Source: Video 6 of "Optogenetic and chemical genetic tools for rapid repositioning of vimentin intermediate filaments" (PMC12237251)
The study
The authors build chemical and light-controlled tools that couple vimentin intermediate filaments to microtubule motors in cultured mammalian cells, and use them to study how vimentin relates to other cell structures.

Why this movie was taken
It is the wild-type control for a comparison with cells lacking RNF26, a proposed linker between vimentin and the endoplasmic reticulum (ER). A live wild-type U2OS cell expresses Vim-mCh-SspB (tagged vimentin, left panel), Halo-KDEL (ER marker, right panel) and iLID-GFP-GCN4-ppKin14, a minus end-directed kinesin designed to bind the tagged vimentin under blue light; the motor is not shown. Both panels show the same cell, with signal dark on a light background. Blue light (488 nm) is given only inside the blue box near the cell edge, as one 113-ms pulse every 4 s; the blue dot at top right marks the pulsing period. Spinning disc confocal; clock in mm:ss, 00:00 to 26:40, about 20 s between movie frames. Scale bar 10 µm.

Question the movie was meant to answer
Do vimentin and the ER change inside the illuminated box and elsewhere in the cell during local blue light, and if so, how and when?

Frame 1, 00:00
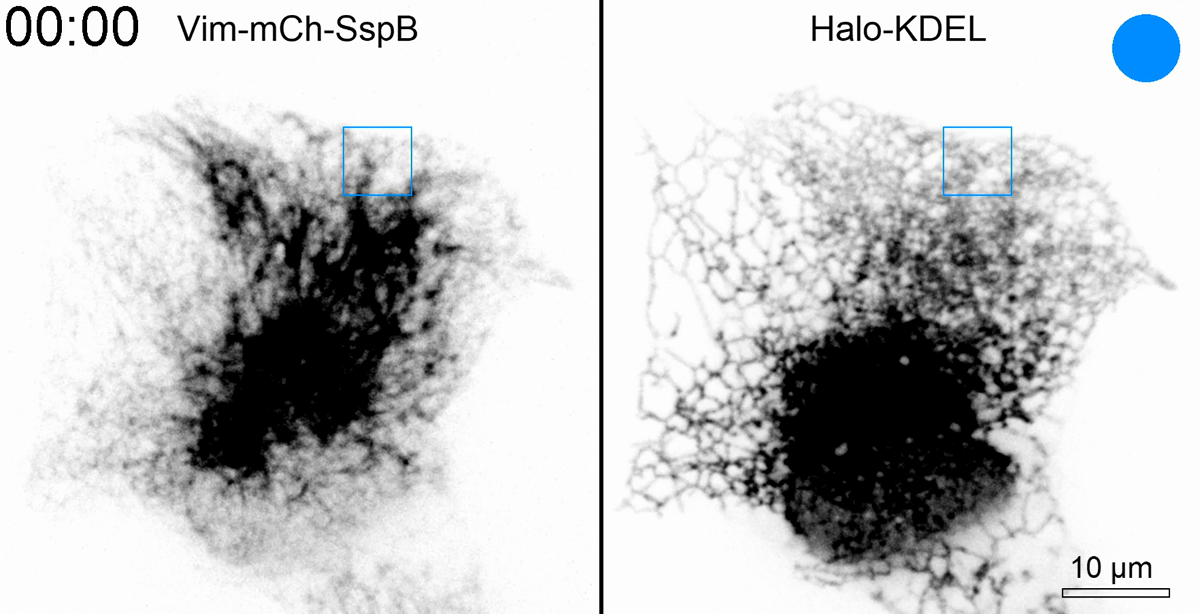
Vimentin filaments in this U2OS cell form a long-lived, flexible network whose layout normally depends on microtubules and their motors, while the ER spreads as a continuous membrane system of sheets and tubules. In other work, RNF26, an ER membrane protein, has been proposed to link the two, and this wild-type cell should still have that link. Blue light should make iLID expose a peptide that binds SspB, recruiting the minus end-directed kinesin-14 to vimentin. Because iLID relaxes in the dark over tens of seconds, pulses every 4 s should keep it engaged near the box. Most microtubule minus ends probably lie near the cell centre, so recruited motors should pull filaments inward, and coupled ER might follow.

Pulsing is just starting, so this is effectively the baseline. Vimentin is already concentrated in a dense central mass, with thick bundles reaching toward the illuminated edge and only sparse strands elsewhere at the periphery; the box covers thin strands just beyond the tips of these bundles. The ER is densest around the cell centre, opens into polygonal tubules at the sides, and forms a finer, tighter mesh in the vimentin-rich sector, including the box. That overlap is compatible with coupling but does not prove it.

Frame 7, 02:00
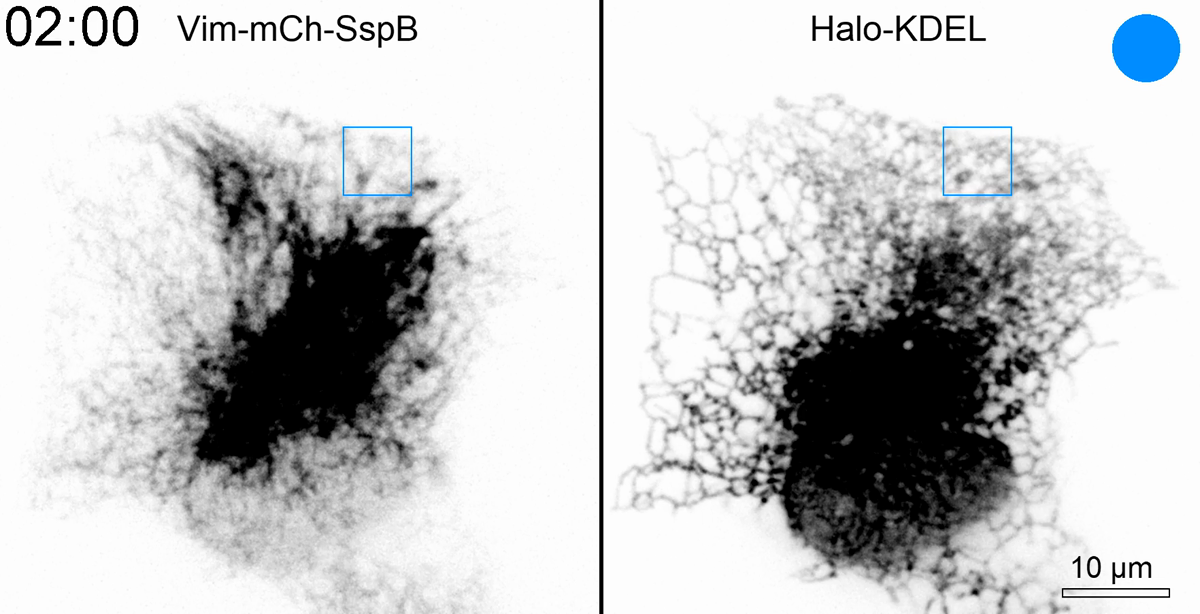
Recruited kinesin-14 is probably now pulling vimentin toward microtubule minus ends. The thick bundles beneath the box draw inward and close up, visibly by 00:40, and by 02:00 they have fused with the central mass into one compact body whose outer edge has retreated roughly 1–2 µm. That is about 1 µm/min, far below the roughly 0.46 µm/s of another moss kinesin-14 moving freely (PMC8298521), as expected if many motors drag an entangled network. Vimentin in the box thins by about 40% by 01:20 and then holds, while the bundle on the far left of this sector largely stays put. Compaction reaches well beyond the box, probably through filament connections and spread of activated motor.

The ER follows closely: its fine mesh gathers into a dense patch over the compacting vimentin, emerging around 00:40–01:00, while the peripheral mesh, including that in the box, becomes sparser. The perinuclear ER also moves: a small ER-free spot inside it, perhaps a vesicle, is carried about 1.4 µm toward the lit side. So the network is contracting between its two ends, not simply being reeled toward the nucleus. Tubules on the opposite side remain an open polygonal network. This supports mechanical coupling, but cannot by itself assign it to RNF26 rather than to other links or to membrane being trapped in the contracting network.

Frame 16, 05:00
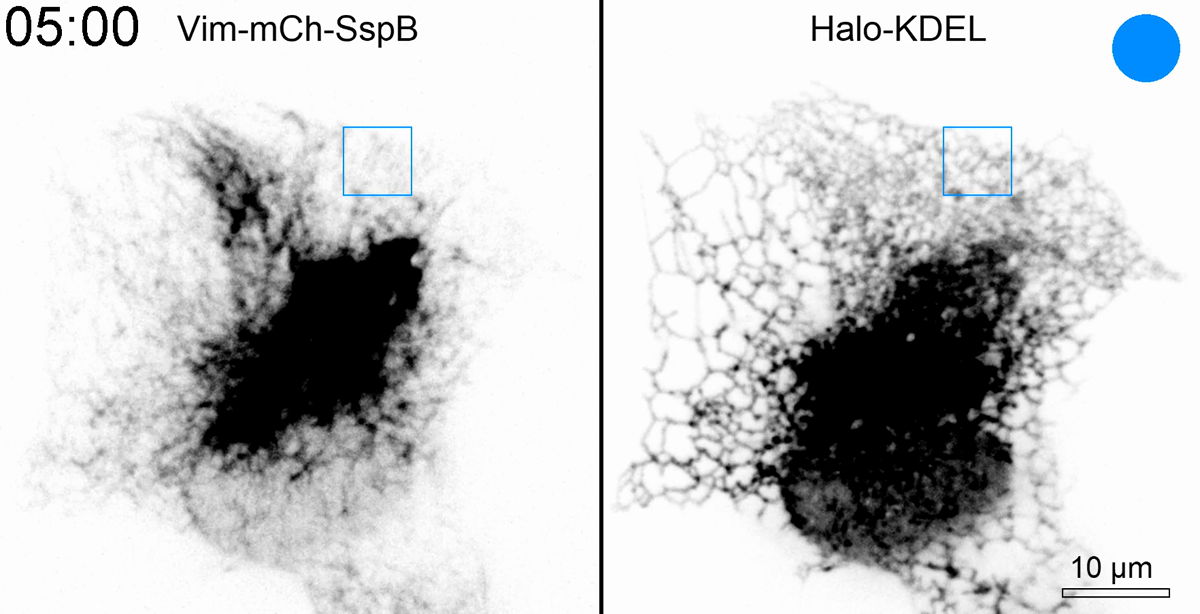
Vimentin keeps contracting at a similar overall pace, now visibly from both ends, as expected if motors shorten a connected network instead of only towing its lit edge. The edge facing the box retreats roughly another 1–2 µm in three minutes, and the opposite end of the elongated mass advances about 1 µm toward the light. The ragged edge becomes sharp and gaps along its flank close. Vimentin in the box holds until about 03:00, then halves by 05:00. The diffuse signal over the nucleus and the vimentin at the field's edge hardly change, so this is removal of filaments, not bleaching. The bundle on the far left still holds its place, perhaps because it is anchored or carries fewer motors.

The ER patch over the vimentin darkens and joins the perinuclear ER by about 04:00–04:40, ending close to the vimentin edge. Membrane probably continues to flow in and pack among the filaments, and the ER-free spot in the perinuclear ER shifts another 0.7 µm toward the lit side, so membrane from the nuclear side is being drawn outward into the same body. Yet ER tubules persist in the box where vimentin is nearly gone, although thinner, so coupling looks partial: microtubules or other contacts probably hold this peripheral network, while the continuous ER can resupply it.

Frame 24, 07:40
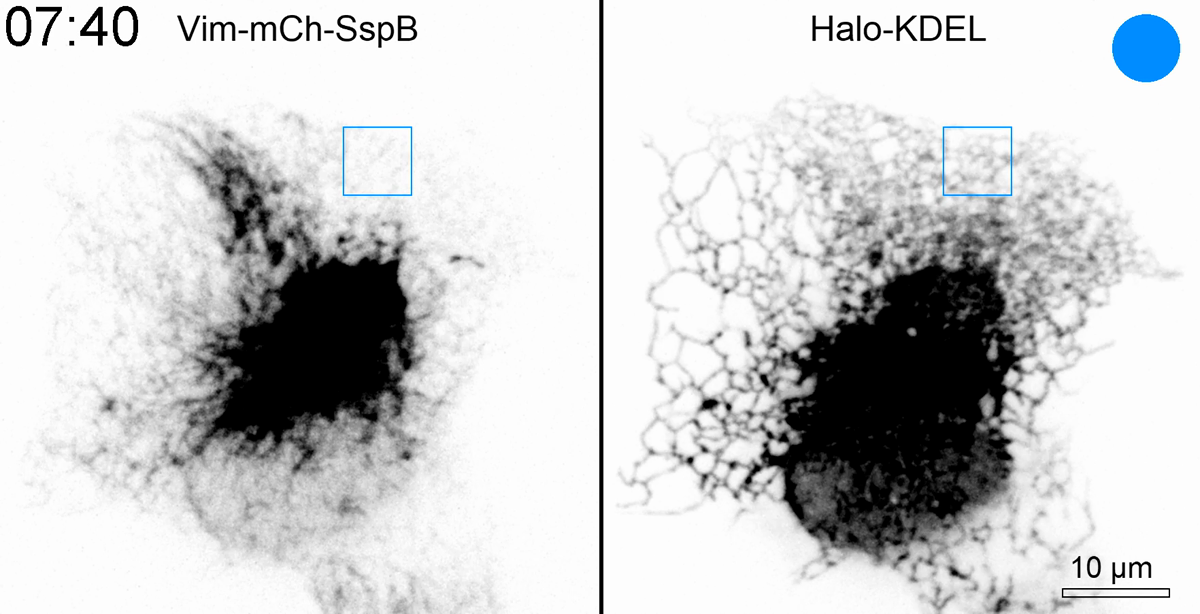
Vimentin now shortens faster than at any earlier point: the elongated mass loses about 4 µm of length in 160 s, probably because kinesin-14 pulling finally overcomes whatever held its ends apart. The corner nearest the box retreats by roughly 2.5 µm, and the opposite end advances nearly 2 µm toward it, so the mass becomes stubbier from both sides. Vimentin in the box drops to little more than background. Small vimentin fragments lie in the space just ahead of the mass, either left behind or arriving from the periphery. On the flank away from the box, strands become more radially aligned by 07:20–07:40, as expected if tension now reaches filaments far from the light. The far-left bundle still mostly resists, though strands link its inner end to the mass.

The dense ER retreats alongside the box-facing edge and its ER-free spot edges a further 0.6 µm toward the lit side, again favouring coupling. But from about 05:20–05:40 a finer, denser ER mesh builds between the mass and the box, peaking near 07:00, where vimentin is sparse. Membrane probably refills this space through the continuous network along microtubules, or lags as vimentin withdraws; either way, ER distribution is not set by vimentin alone.

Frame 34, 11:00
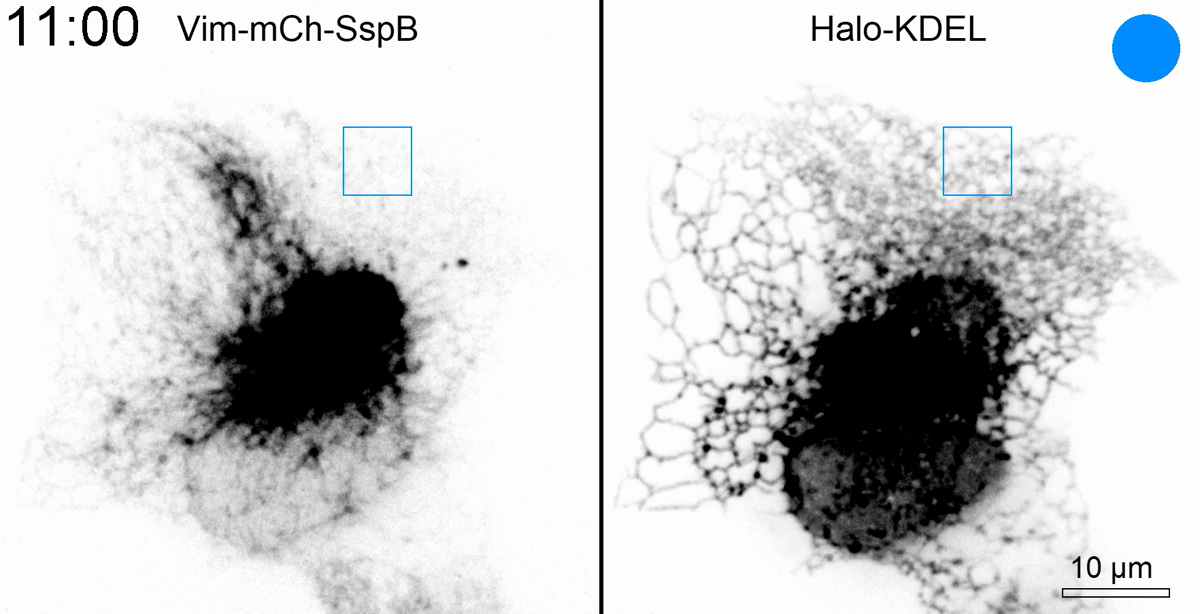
Vimentin shortening slows about threefold as the body starts to round up, as expected if kinesin-14 still pulls but the compacted filaments now resist. Both ends still close in by about 1 µm, and the square corner facing the box becomes smoothly curved by about 10:00. The small fragments ahead of it meet this edge from 08:20–08:40 and are mostly gone by 11:00, so they were probably being gathered inward. One detached piece on the far flank instead shrinks from a short curved strand to a spot without moving in, perhaps folding up without a productive microtubule track. The far-left bundle keeps its outer position but thins, and its inner strands draw together toward the mass, so its resistance may be weakening.

The dense ER edge retreats with vimentin and turns patchier near the box-facing corner. Its ER-free spot now stays still, as expected for material near the middle of a body shortening from both ends. A fine ER mesh persists through the vimentin-poor sector and the box. This persistence favours resupply or independent anchoring over brief lagging. On the left flank, away from the light, ER tubules carry dense nodes, possibly membrane redistribution or ER stress.

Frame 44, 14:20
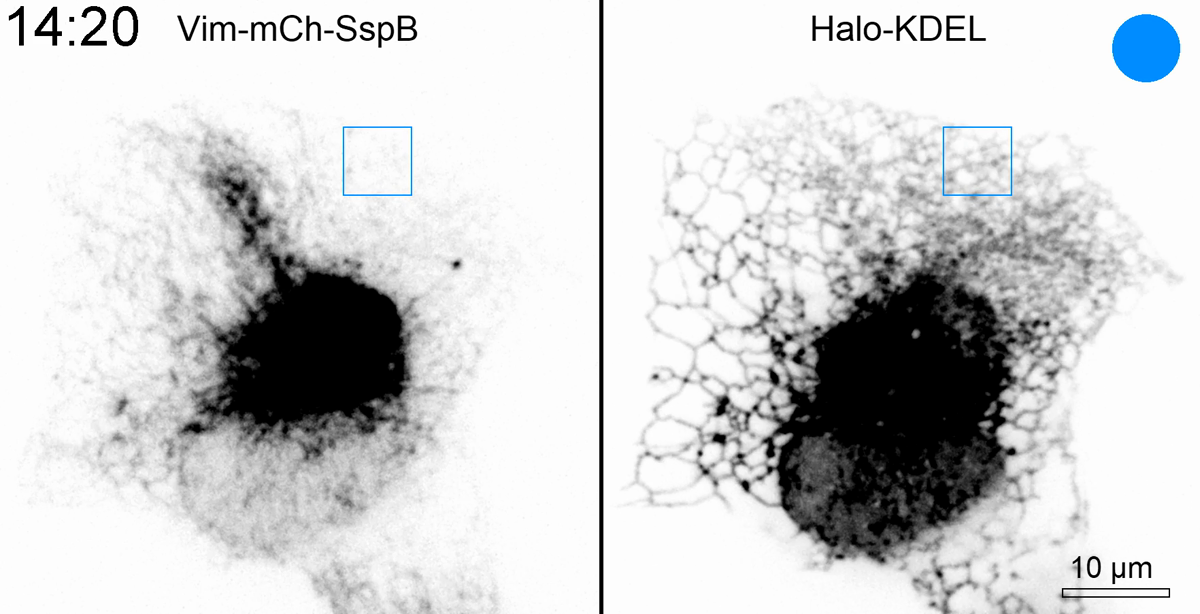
Vimentin is now rounding into a compact body beside the nucleus, probably because kinesin-14 gathers the remaining loose filaments around a core that still shortens slowly. The edge facing the box draws back about another 1 µm, little slower than before, and the body shortens while becoming slightly broader. The left flank draws in, strands over the nucleus thin, and the mass fills out on the flank away from the far-left bundle, close to the nucleus. That bundle's inner strands converge into a narrow tether while its outer part keeps paling but still reaches the same region, so it still resists as filaments are pulled in or lost.

Dense ER fills the same notch beside the nucleus, by about 12:40–13:20. This matched shift far from the light again favours coupling or co-packing. Yet a patch of dense ER near the box-facing corner stays paler than its surroundings, although vimentin there stays dense, so membrane may be partly excluded from the most tightly packed filaments. Fine ER persists in the nearly vimentin-free box, supporting independent anchoring or resupply.

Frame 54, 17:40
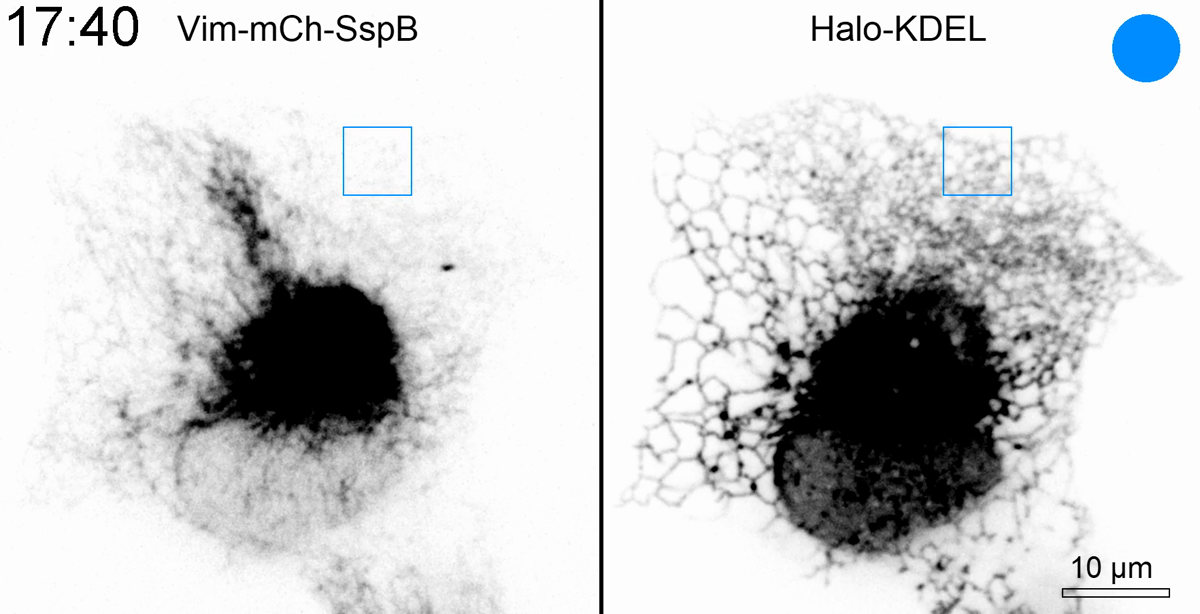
Kinesin-14 probably still pulls on the vimentin body, which has almost stopped shortening and now shifts bodily toward the nucleus. The box-facing edge draws back about 0.8 µm over 200 s and becomes rounder, the body's centre moves a similar distance, and strands beside the mass remain drawn toward it. The far-left bundle still reaches its outer region, so its anchorage persists. The compact detached spot on the opposite flank sits still until about 17:00, then stretches and shifts inward by roughly 0.9 µm by 17:40. Probably it has gained a motor-bearing microtubule track or a connection to the mass.

The dense ER rounds and retreats with vimentin. The ER-free spot inside it drifts about 0.9 µm toward the nucleus, reversing its earlier travel toward the lit side and matching the shift of the vimentin body, as expected if membrane and other organelles are trapped in it. ER tubules on the far flank become more crowded and nodular, perhaps as membrane redistributes. Fine ER persists in the box, so long-range compaction still does not empty it.

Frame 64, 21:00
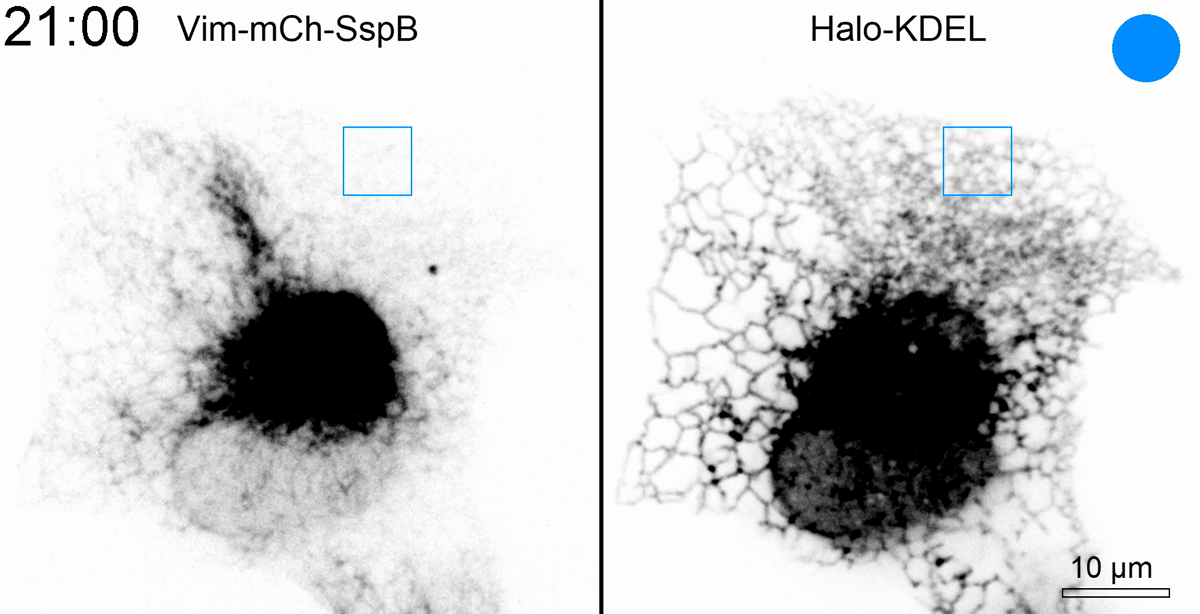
Kinesin-14 pulling has probably come close to balance with the compacted vimentin's resistance and its remaining anchors. The box-facing edge retreats only about 0.6 µm in 200 s, and the body keeps its length against the nucleus. The far-left bundle thins and pales, especially toward its outer end, but still spans nearly the same distance, so filaments are probably leaving a persistent anchored strand; the diffuse signal over the nucleus stays steady, which argues against bleaching. The detached vimentin spot jumps roughly 1.5 µm inward by 18:20, then stalls and alternates between stretched and round. That fits intermittent motor engagement better than steady transport on one track or a firm link to the mass.

The dense ER's outer edge recedes slightly with vimentin, and its internal ER-free spot shifts about 0.5 µm the same way, so membrane and vimentin still move together as both slow. On the left flank, tubules keep rearranging into larger polygons, and a dense node beside the perinuclear ER disappears by 20:20, perhaps merging with it. Individual nodes there are therefore dynamic. Fine ER still fills the nearly vimentin-free box.

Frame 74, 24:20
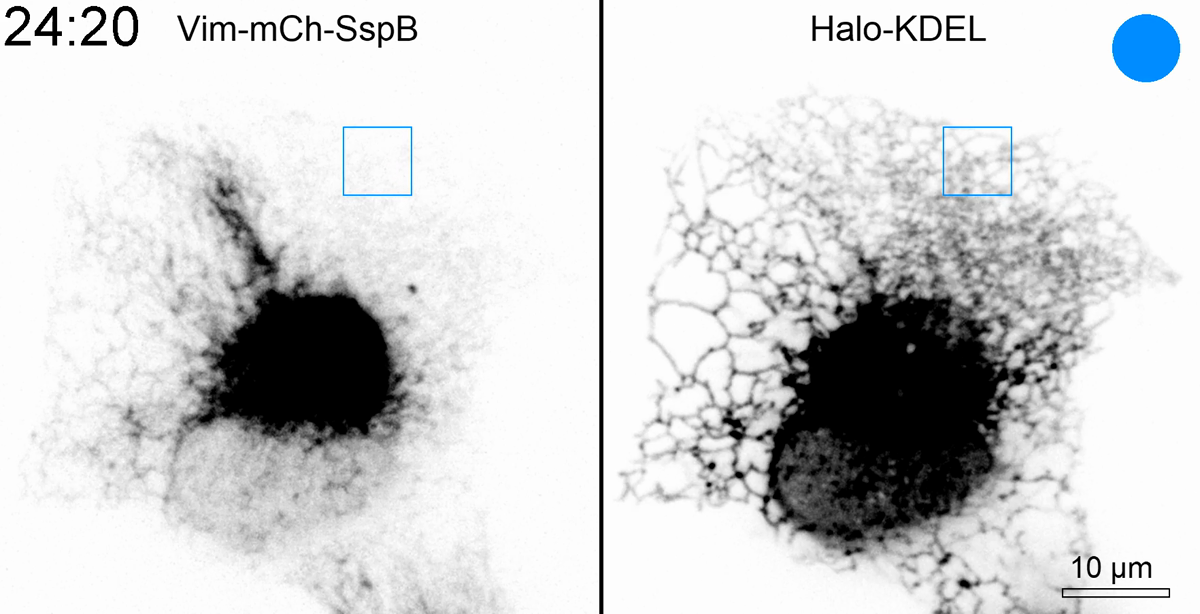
Vimentin is now close to mechanical balance: kinesin-14 probably still holds the compacted body under tension, but its box-facing edge retreats only about 0.4 µm in 200 s. Remaining motion is mostly in loose filaments. The far-left bundle narrows into a thinner, straighter strand, and neighbouring strands align toward the mass, as expected for a tethered bundle under tension as filaments are drawn in or lost. The detached spot moves about 1.5 µm inward by 21:40, stalls until about 22:40, then creeps roughly another 1 µm. It pales between about 23:00 and 23:40 but is dark again by 24:00, so it probably left focus or unfolded briefly without losing filaments. Its stop-and-go movement again suggests intermittent motor engagement.

The dense ER stays packed with vimentin, and its ER-free spot hardly moves. ER around the thinning bundle and along the cell edge gradually opens from fine mesh into resolvable polygonal tubules, perhaps because fewer filaments crowd it or membrane has drained inward. The mesh in the box persists at nearly the density it has had since vimentin left, so independent anchoring or resupply probably maintains it.

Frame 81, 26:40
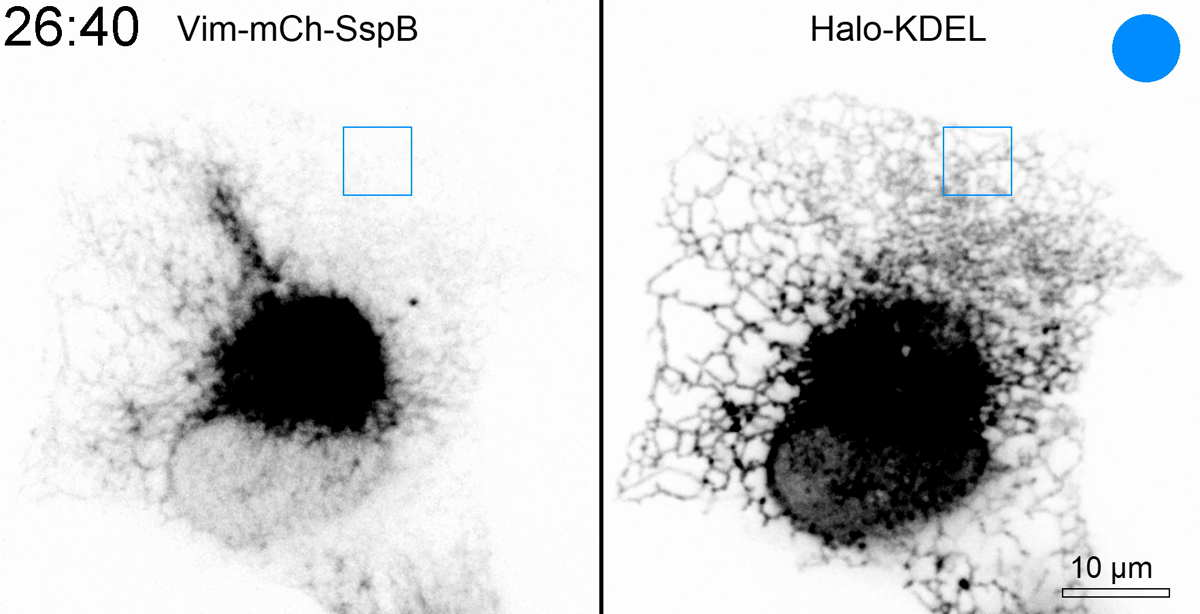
Vimentin stays close to mechanical balance to the end, with kinesin-14 probably holding the compacted body under tension against the nucleus. Its box-facing edge retreats only about 0.4 µm. The far-left bundle narrows and its outer part pales, yet it still spans most of its length, so anchorage outlasts much of its filament content. The detached spot rests until about 25:20, then moves roughly 1.4 µm, mostly alongside the mass rather than straight toward it, and ends compact and dark. That fits intermittent transport on a local microtubule.

Dense ER draws in slightly with vimentin, while its ER-free spot barely moves. Tubules on the left keep remodelling and their dense nodes grow, perhaps as membrane collects there, and mesh persists in the nearly vimentin-free box, so coupling is strong in the compacted core but partial at the periphery. Only comparison with RNF26-deficient cells can show how much of it needs RNF26. Because pulsing never stops, reversibility remains untested.

